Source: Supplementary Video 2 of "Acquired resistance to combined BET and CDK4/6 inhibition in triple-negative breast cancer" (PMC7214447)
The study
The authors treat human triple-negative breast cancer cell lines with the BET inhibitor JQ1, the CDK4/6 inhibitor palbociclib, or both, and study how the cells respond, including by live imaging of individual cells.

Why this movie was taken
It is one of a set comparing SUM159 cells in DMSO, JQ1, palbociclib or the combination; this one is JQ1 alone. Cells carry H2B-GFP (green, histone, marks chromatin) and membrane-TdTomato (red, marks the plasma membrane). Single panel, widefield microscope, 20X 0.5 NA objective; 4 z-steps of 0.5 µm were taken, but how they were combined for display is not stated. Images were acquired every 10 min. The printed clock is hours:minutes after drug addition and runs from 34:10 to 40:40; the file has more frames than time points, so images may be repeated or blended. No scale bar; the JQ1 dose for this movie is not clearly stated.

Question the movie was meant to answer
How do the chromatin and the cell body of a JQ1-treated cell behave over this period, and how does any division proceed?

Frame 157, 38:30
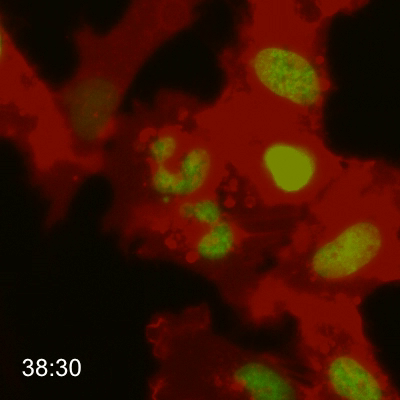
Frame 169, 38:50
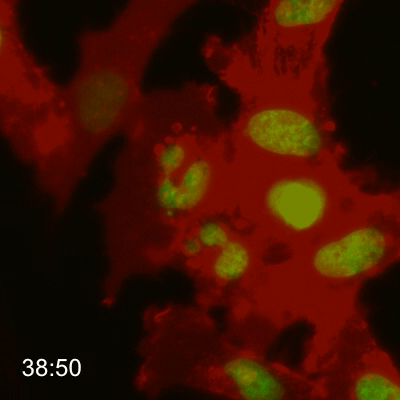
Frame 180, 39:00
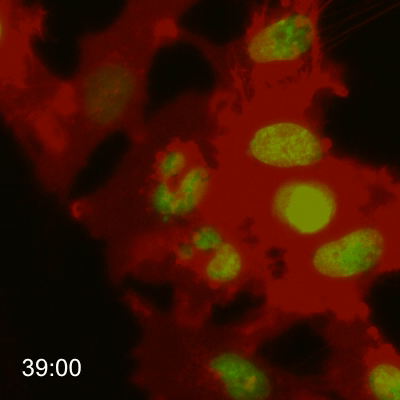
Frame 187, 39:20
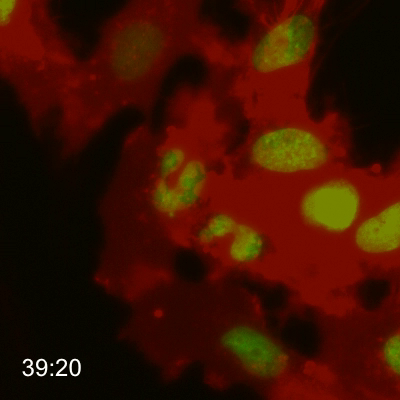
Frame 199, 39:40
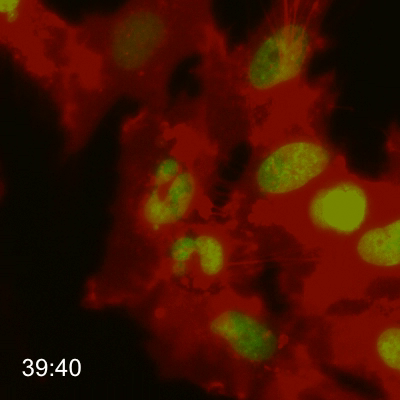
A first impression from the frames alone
The micronucleus turns with the lower daughter nucleus as one unit, while the upper sister nucleus does not. From about 38:10 to 40:40 the line joining the two lobes of the lower nucleus swings by roughly 75 degrees (my by-eye estimate from the sheets). The micronucleus stays next to the same, smaller lobe, at a similar distance and at roughly the same angle (about 90 to 115 degrees) to the lobe axis. Most apparent abutting and separating is therefore small movement superimposed on a shared rotation. A freely drifting micronucleus should lose this relation. A persistent tether, such as a thin chromatin or envelope link, a shared lamin or cytoskeletal cage, or common perinuclear ER, is my inference. The upper nucleus turns far less, and if anything the opposite way, so the sisters are not turned as one body. The earlier notes record contact and separation but not the shared rotation.

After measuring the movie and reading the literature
Extra nucleus and membrane body follow turning nucleus
In one daughter of one drug-treated cell, the nucleus turned by about 90 degrees and the small extra nucleus beside it kept its place, but the one nearby membrane body that could be followed also kept its place for part of that time, so a private tether is not shown.

A JQ1-treated SUM159 cell divides with missegregation and leaves two multilobed daughter nuclei with a small round chromatin body, presumably a micronucleus (MN), between them. The first reader said the MN turns with the lower nucleus as one unit while the sister does not, and suggested a tether. The tests that could settle a tether (lamin, ER or cytoskeletal marker, z-stack, laser cut) cannot be run on this movie, and everything below is one daughter of one cell.

The turning is real. Using one frame for each distinct image, from 38:00 to 40:40 the lobe axis turned +91 degrees and the MN bearing +92; the angle between them had an SD of 10 degrees and the distance was 21 px, SD 2. Registration gave +88 for the whole lower chromatin mass and -6 for the sister, apart from a failed pair of steps around 38:20. Nearly all the turn is over by 40:00.

Several measurements go against a rigid unit. Step-by-step turns do not correlate (r = 0.19), the angle jitters by 13 degrees per step, and a random walk with such steps would stay this confined in about 5% of runs. Before 37:50 the nucleus turned 43 degrees and the MN only 11 as it moved in.

The reader's refutation test was a nearby cytoplasmic body that keeps the same relation. The one body that could be followed did: from 37:40 to 39:00 it turned +68 degrees, the nucleus +67 and the MN +57. Within the claimed window it covers only 29 of the 91 degrees, its identity is weak at the end, and it may belong to a neighbour. Gaps between MN and lobe show no H2B strand, though the sister's own strand is visible. I infer, without a marker to test it, that the nucleus and its surroundings turned together (about 60%). A thin link (20%) or a slow MN in crowded space (20%) remain possible.

No other movie gave a clear repeat: 0 of 2 testable. Movie 4 is partial, as the cell elongates; in Movie 3 the MN wanders. Movies 1, 5 and 6 were only viewed as stills.

Fig. 5e appears to show this cell, and the paper reports missegregation but not rotation. Nuclear rotation with circulating cytoplasm is known, at about 50 degrees/h in Caco-2 cells. What is left is one micronucleus keeping its place beside a turning nucleus, a modest new case of a known behaviour.

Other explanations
1. Physical link specific to MN and small lobe, about 20%. For: 18-25 px throughout, repeated touching. Against: clear gaps with no visible H2B strand at 38:40-39:00 and 39:30, although the sister's strand is visible; angular jitter; MN arrived only at about 37:50-38:00. A thin or H2B-free link is below what this movie can show.
2. A slow MN in crowded space, or chance, about 20%. For: no step coupling, random-walk P = 0.05, one cell; MN wanders in Movie 3. Against: net turns agree within 2 degrees over 91.
3. Reshaping of the lower nucleus as part of the apparent turn: a contributor (C shape to kidney); registration of the whole mass gives +88, so not the main cause.
4. Field rotation, or both sisters turning as one body: against, since the sister turned at most 16 degrees, in the opposite sense.

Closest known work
Nearest, opened in part: PMC12387757. Caco-2 nuclei rotate at about 50 degrees/h with surrounding cytoplasm circulating in the same direction, driven by actomyosin. Same: nucleus and surroundings turn together, at a similar rate (about 43 degrees/h here from 38:00 to 40:00). Differs: clockwise, isolated epithelial cells, hours long; no micronucleus matched in the search. What is left as new: one micronucleus keeping its place beside a turning daughter nucleus.
PMC2851613, opened in part: micronuclei from lagging chromatin or bridges in HeLa H2B-GFP; bridge-derived chromatin apart from or joined to the nucleus. No match for rotation.
PMC7502055, opened in part: micronucleus fates; most persist. No match for rotation.
PMC3206950, abstract only: micronuclei joined by a thin chromatin stalk, formed by interphase budding.
PMC7759381, abstract only: co-movement of organelles and cytoskeleton in frog egg extract.
The 8 searches matched titles and abstracts only, so absence of a report is weak evidence.

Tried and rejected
Unseeded watershed split or merged lobes; seeded version failed at three time points, replaced by manual centroids. Registration failed around 38:20 in both nuclei. Level correlation rejected because both series trend. Step correlation found nothing (r = 0.19) and, with 16 steps and 13-degree jitter, has little power; there was no positive control for it. Random-walk null gave P = 0.05, not decisive. Other red bodies could not be followed because of clipping. Not done, and no analysis calls remain: full tracks in Movies 3 and 4, the dot in Movie 6, the red body beside the upper nucleus in the DMSO Movie 1, and the tiny green dot beside the sister nucleus.

